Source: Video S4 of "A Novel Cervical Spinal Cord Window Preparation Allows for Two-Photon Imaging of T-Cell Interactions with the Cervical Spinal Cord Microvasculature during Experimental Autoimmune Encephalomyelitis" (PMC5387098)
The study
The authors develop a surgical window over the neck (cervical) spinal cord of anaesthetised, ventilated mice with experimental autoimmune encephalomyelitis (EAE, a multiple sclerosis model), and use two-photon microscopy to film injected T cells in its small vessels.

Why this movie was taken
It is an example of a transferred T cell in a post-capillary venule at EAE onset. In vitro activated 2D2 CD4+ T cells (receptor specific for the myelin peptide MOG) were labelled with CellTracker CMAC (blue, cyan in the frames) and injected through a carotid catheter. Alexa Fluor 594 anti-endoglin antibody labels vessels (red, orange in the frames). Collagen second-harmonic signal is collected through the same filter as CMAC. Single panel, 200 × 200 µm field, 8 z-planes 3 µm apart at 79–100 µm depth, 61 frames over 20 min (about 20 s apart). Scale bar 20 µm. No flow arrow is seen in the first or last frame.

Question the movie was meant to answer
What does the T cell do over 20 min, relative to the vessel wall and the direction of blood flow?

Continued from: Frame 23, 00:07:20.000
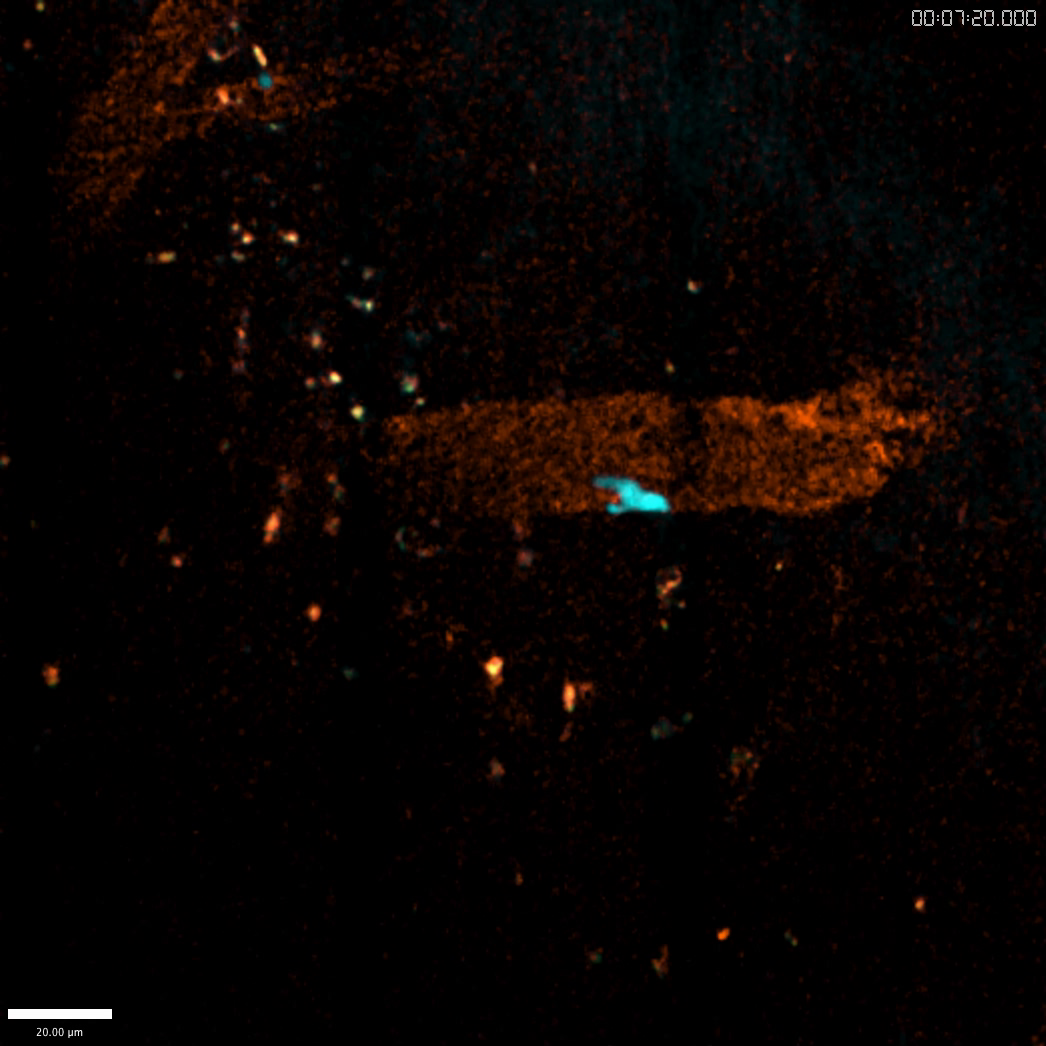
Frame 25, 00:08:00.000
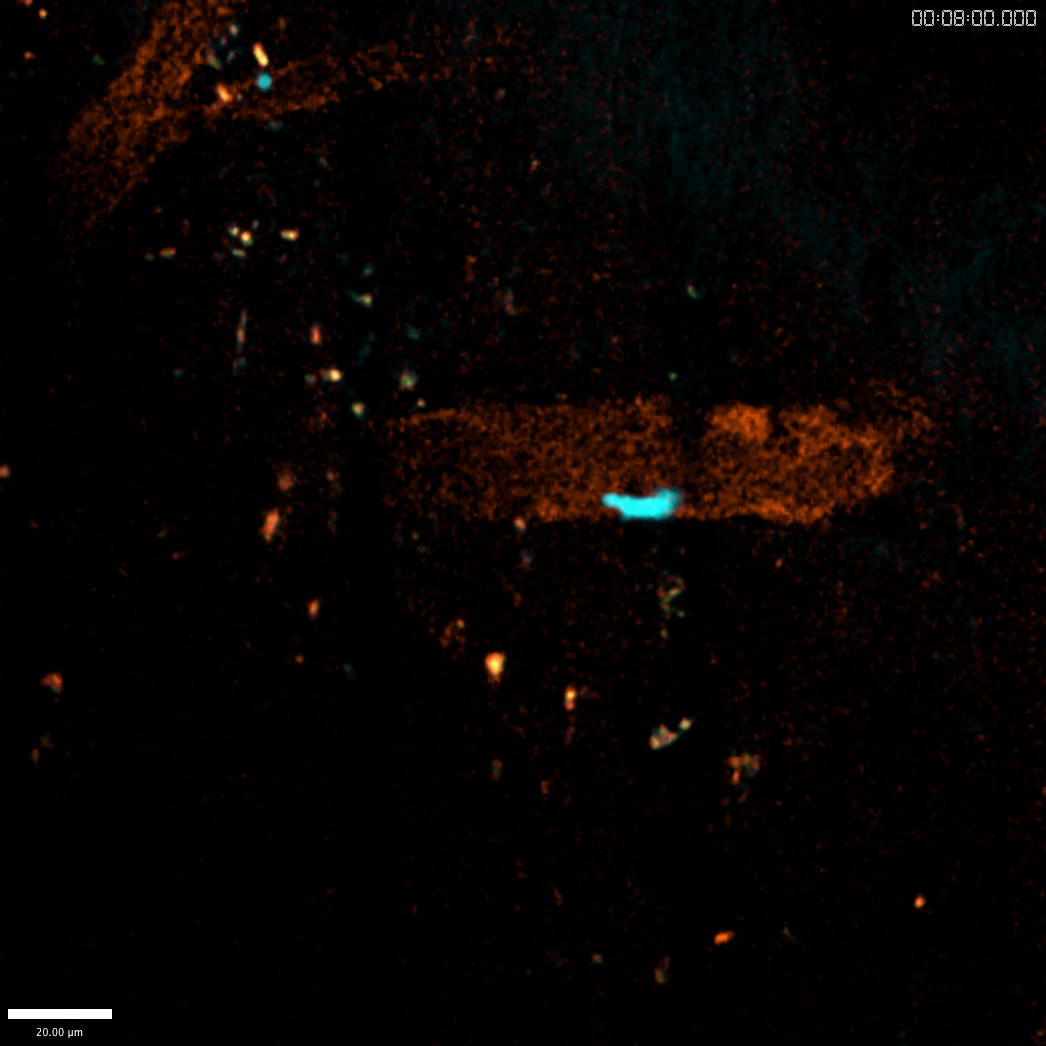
The T cell has rebuilt a single front-rear axis and keeps creeping in its new direction, back along the wall. Its two trailing prongs merge into one: the inner prong thickens by 07:40 while the shorter wall prong shrinks, and by 08:00 a single blunt rear lobe remains. The cell now lies flattened along the wall, about 15 µm long and 5 µm thick, much as it did during its first crawl. Both ends advance only about 2 µm in 40 s, roughly 3 µm/min, so regaining this shape has not yet restored the earlier speed. Probably myosin contraction and adhesion release have tidied up the rear, leaving the narrow lobe as a new uropod.

The leading tip now bends inward from the wall over the endoglin band. This could be a fresh protrusion testing a path, but the tip is blurred and depth drift could contribute. The cell remains within the endoglin outline, without detachment or crossing.

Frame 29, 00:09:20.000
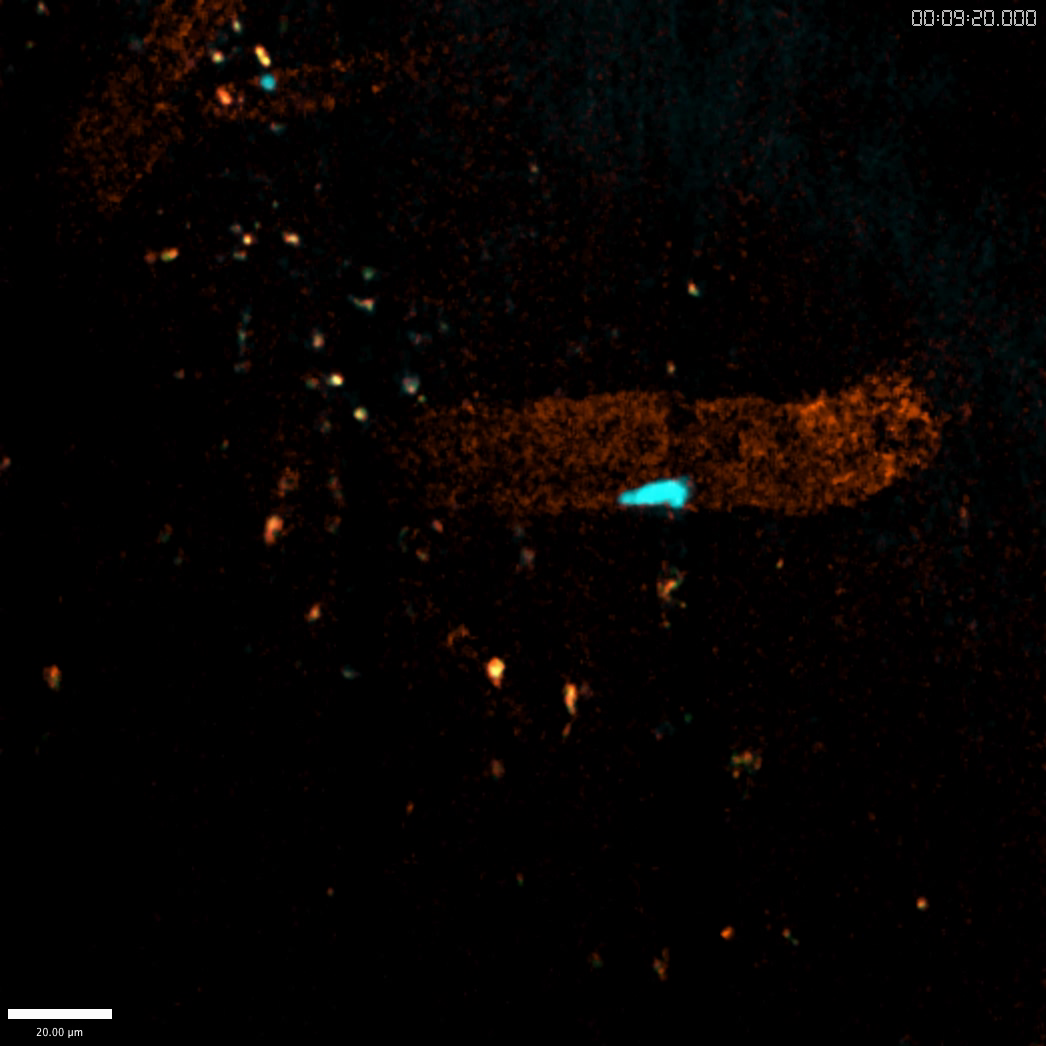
The T cell keeps its new polarity but pauses to probe sideways before edging onward. The tip that bent inward at 08:00 is followed by a real shape change: by 08:20 the front half swells away from the wall, and by 08:40 it reaches about 8 µm across the vessel. Meanwhile the rear draws in by 2–3 µm as a thin tail along the wall, shortening the cell from about 15 to 12 µm. The lobe persists through changes in imaged depth, so focus drift alone does not explain it.

By 09:00 the lobe subsides, and by 09:20 the front has gained about 2 µm and the cell lengthens along the wall to about 14 µm. Contraction probably pushed the cell's bulk forward while actin protrusion tested a sideways route, then returned to the wall path. A dark gap in endoglin signal may be shadowing the tip, so its advance is uncertain.

Net progress is only about 2 µm/min: adhesion holds, without visible crossing.

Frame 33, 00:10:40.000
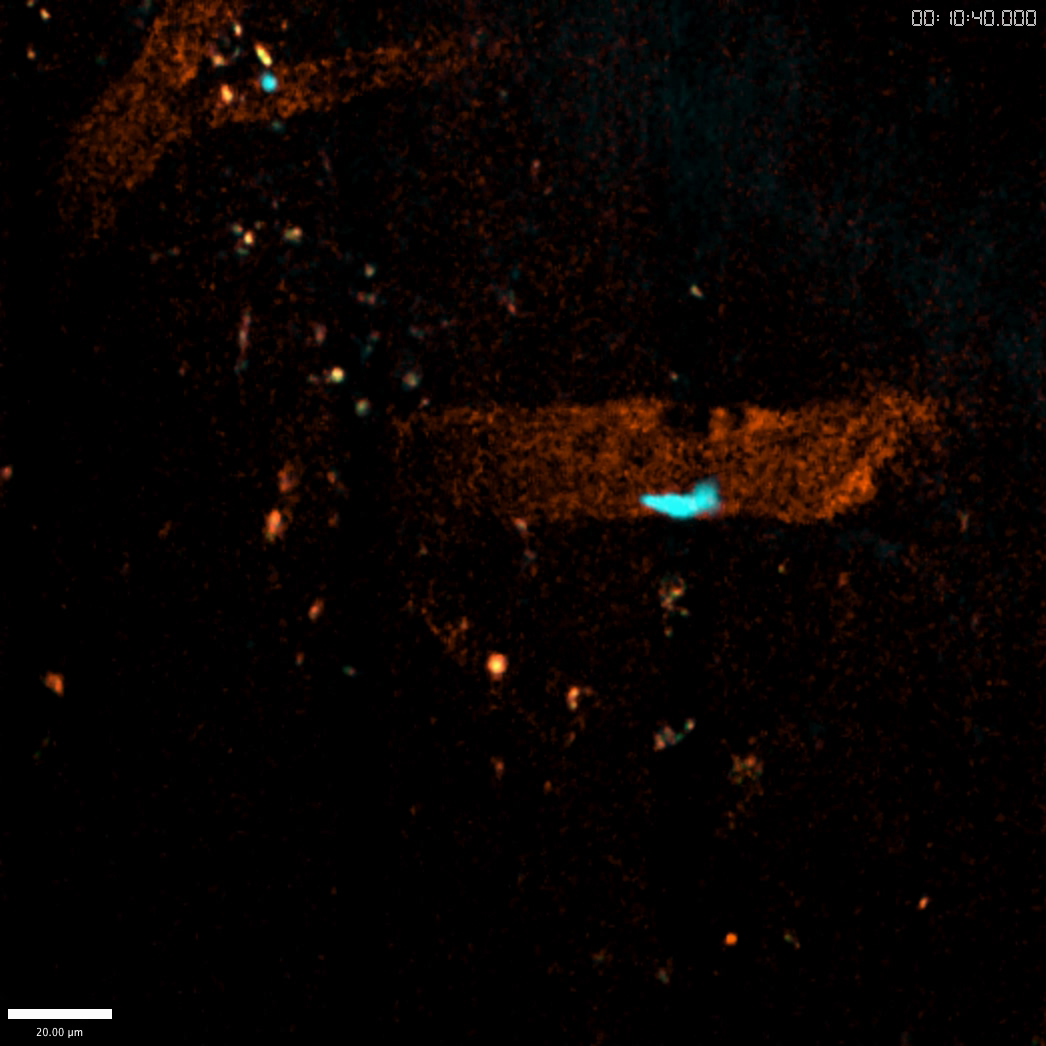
The T cell resumes crawling in its reversed direction, through a pause followed by a brisk step. For the first 40 s neither end gains more than about 1 µm, although the front thickens and bends down against the wall. The front then extends a dim lobe about 4 µm along the vessel by 10:20, stretching the cell from about 13 to 17 µm. By 10:40 the rear has drawn up about 3 µm while the front gains another 2 µm. The body as a whole therefore shifts about 3 µm in 20 s, briefly matching the pace of the first crawl, although the average over the interval is only 3–4 µm/min.

This repeats the protrude-then-contract sequence of the first crawl, probably by actin extension in front, then myosin contraction and adhesion release behind. The dark gap may exaggerate the front's sudden jump, but the rear's advance supports real travel. Slow creeping is thus not a fixed limit of this cell: it still has the machinery to move fast when front and rear work together.

The new front now turns inward over the endoglin band, so sideways probing probably continues alongside forward movement. Its brief bend toward the wall did not carry it beyond the vessel outline: no crossing or detachment is shown, and flow direction remains unknown.

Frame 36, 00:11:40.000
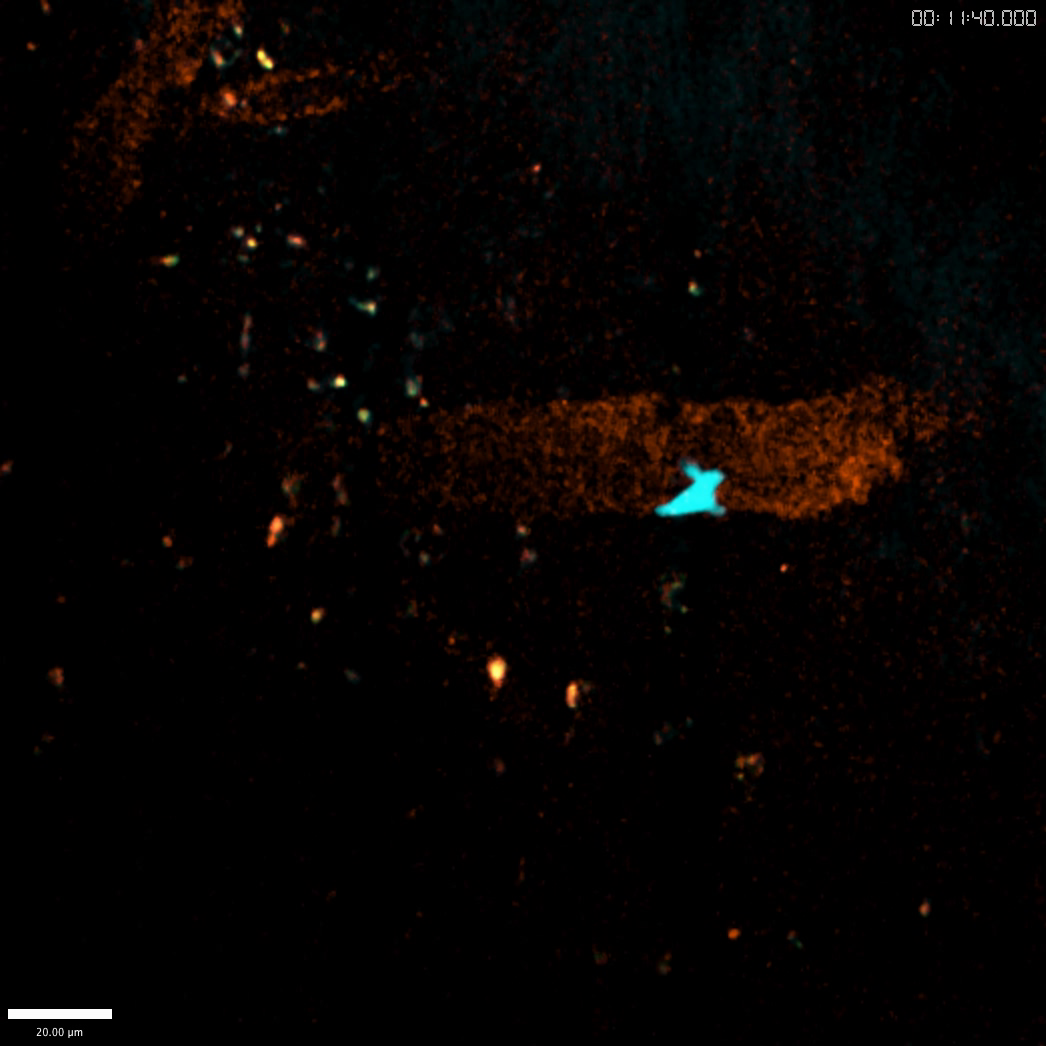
The T cell stalls at its front and probes across the vessel instead of continuing along the wall. The inward turn seen at 10:40 grows into a definite lobe by 11:00 and persists, reaching about 10 µm from the wall, roughly mid-vessel. By 11:40 the front has split: one prong points obliquely forward, a dimmer one angles inward and backward, and a short foot keeps to the wall ahead.

The front gains only about 1 µm in 60 s while the tapered rear draws up about 3 µm, shortening the cell from about 15 to 13 µm. Probably contraction feeds the cell's bulk forward while actin polymerisation is divided among competing protrusions, as at 05:40. That earlier fork preceded reversal, but here the rear still trails, so polarity is not yet lost. All prongs remain within the endoglin outline, so the cell is neither detaching nor visibly crossing. Imaged depth shifts by 11:40, so the dim prong's full extent is uncertain.

The small CMAC-positive body that lodged in the side branch at 07:00 is gone by 11:20, having stayed in place for about four minutes. The branch and a spot beside it remain clear, so a focus change does not explain the loss. Blood probably carried it off, which suggests that branch is perfused but gives no flow direction for the crawling cell's venule.

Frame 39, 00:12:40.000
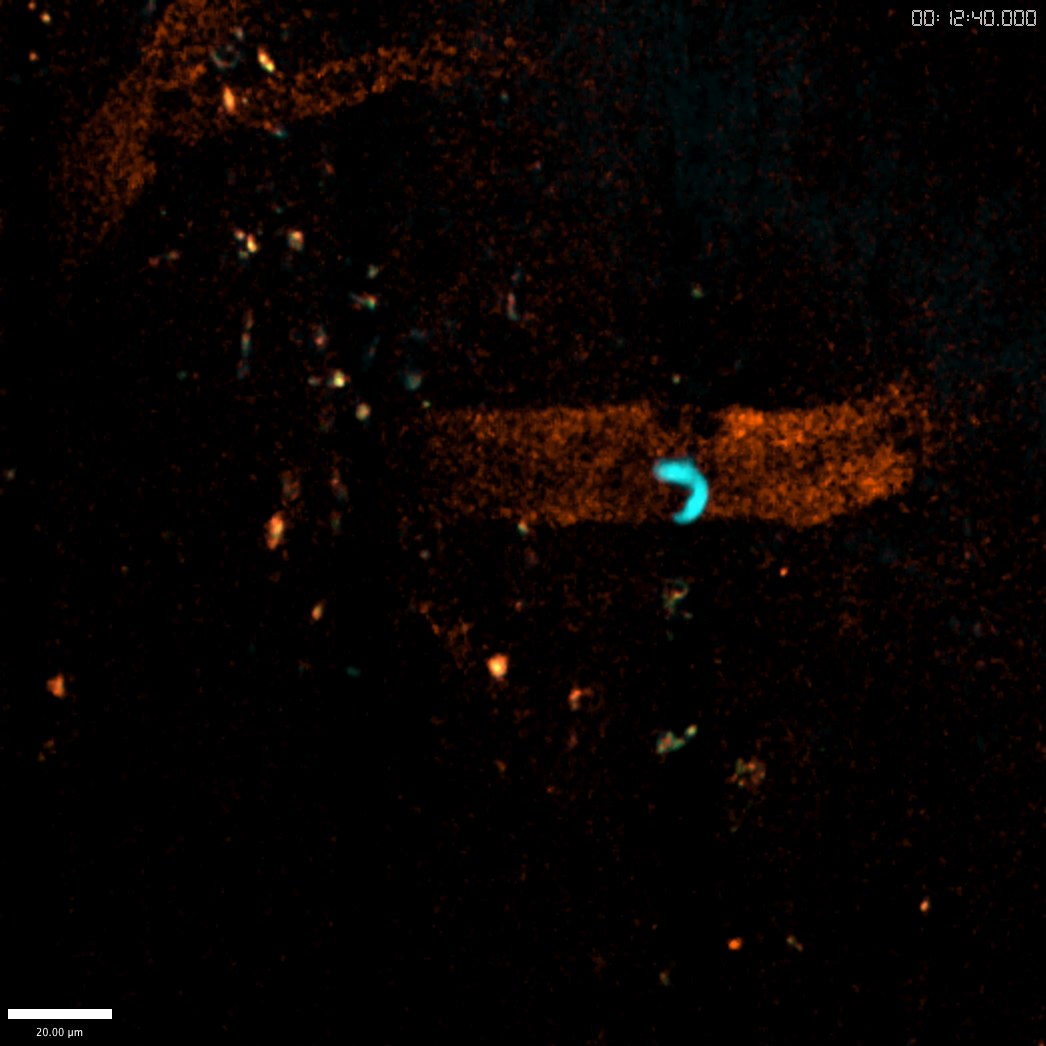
The T cell loses the polarity it still had at 11:40 and reorganises around its backward-pointing prong, probably starting a second turn. By 12:00 that prong brightens and thickens while the oblique forward prong sinks into a rounded edge. The foot ahead along the wall disappears by 12:20, and the old rear on the wall draws in by about 3 µm. By 12:40 the cell is a crescent, with a thick arm near mid-vessel extended about 5 µm back toward the first crawling direction and a narrower arm tapering to the wall.

Actin assembly probably now favours the mid-vessel arm, while contraction withdraws the others and the wall arm becomes the new uropod. A similar crescent preceded the first reversal, but the cell as a whole has not yet travelled back. Flow could also bend a loosely held arm, although its progressive thickening favours active protrusion. The cell stays attached within the endoglin outline, without visible crossing.

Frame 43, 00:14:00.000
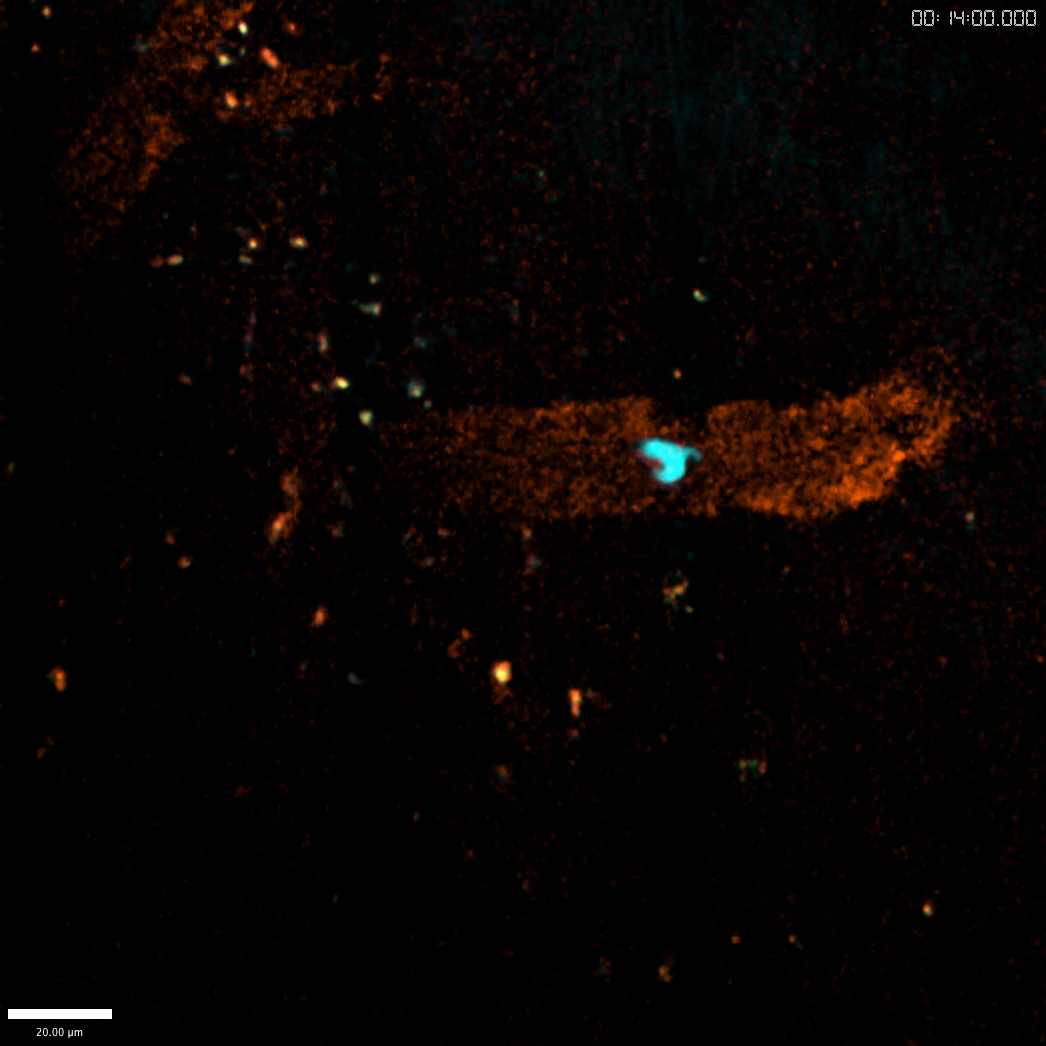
The T cell lets go of the side wall and shifts around the vessel's curved surface, while only edging back in its first crawling direction. By 13:00 the wall arm has pulled in by about 5 µm, and by 14:00 the whole cell lies near mid-vessel, about 7 µm from that wall. Flow would sweep away an unattached cell within one frame, so it is probably gripping the endothelium above or below the lumen.

Its tip gains only 3–4 µm back along the vessel in 80 s, so the second turn is under way but not yet sustained crawling. The rest of the old wall arm shortens into a stubby hook, rather than becoming the uropod proposed at 12:40. A thin prong grows on the opposite side from 13:20, either a new trailing uropod or another probe. Actin-driven fronts and contraction probably still compete.

The cell stays within the endoglin outline, but projection cannot distinguish lumen from outer surface. No detachment or crossing is shown.

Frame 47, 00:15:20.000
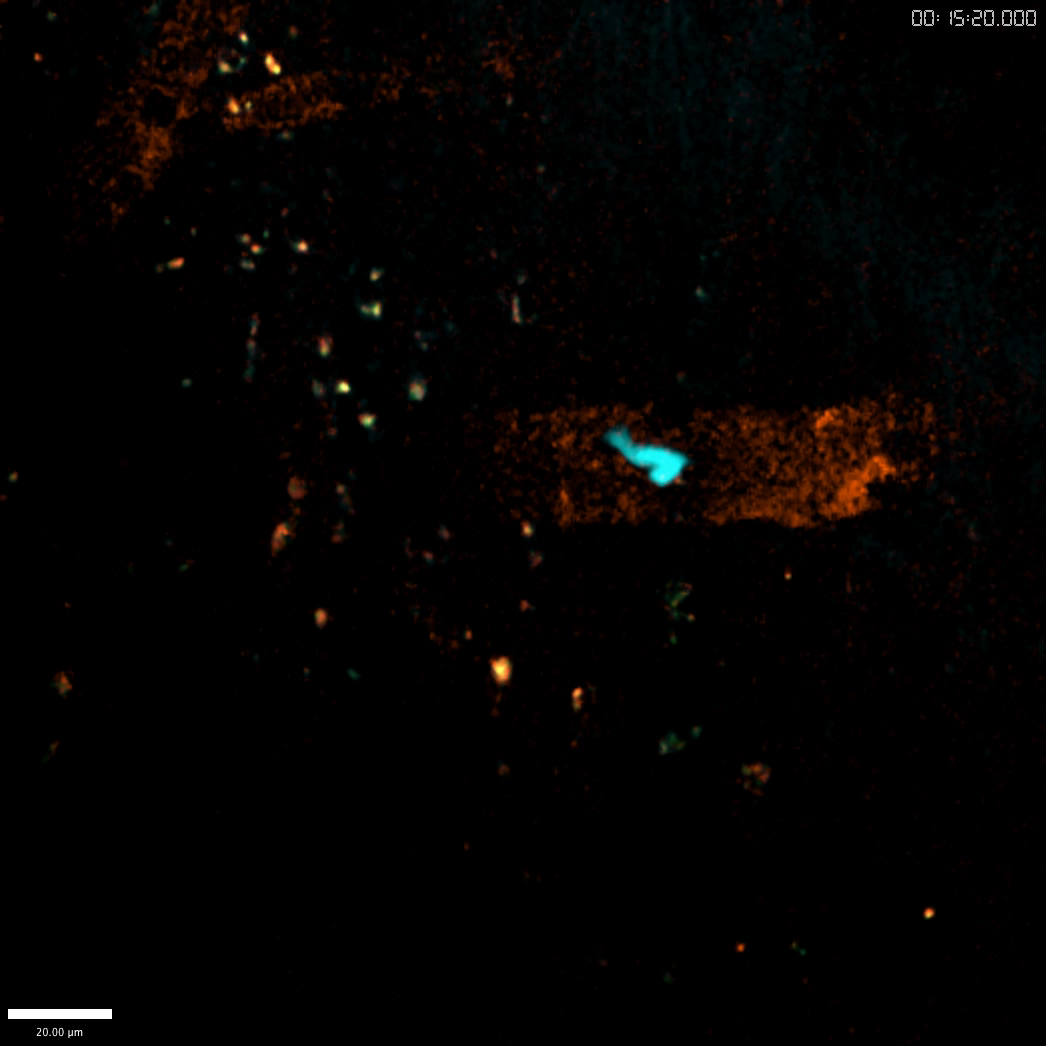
The T cell commits further to its second turn by putting out one dominant front, but most of its body has yet to follow. The oblique arm extends by about 6 µm in 80 s, roughly 4–5 µm/min, pausing around 15:00. It points back toward the first crawling direction and away from the wall the cell left, reaching within about 4 µm of the opposite wall. The stubby hook persists and thickens into a rear bulk that hardly moves.

The thin prong at the rear stays until 15:00, then withdraws about 2–3 µm by 15:20, so it was not a lasting competing front. Probably actin polymerisation drives the arm while the rear bulk still grips the endothelium, and contraction has only begun to clear the back.

The tip is dim, perhaps because it is thin or curves out of the imaged depth. It remains within the endoglin outline, so this is extension over the vessel surface, without visible crossing or detachment.

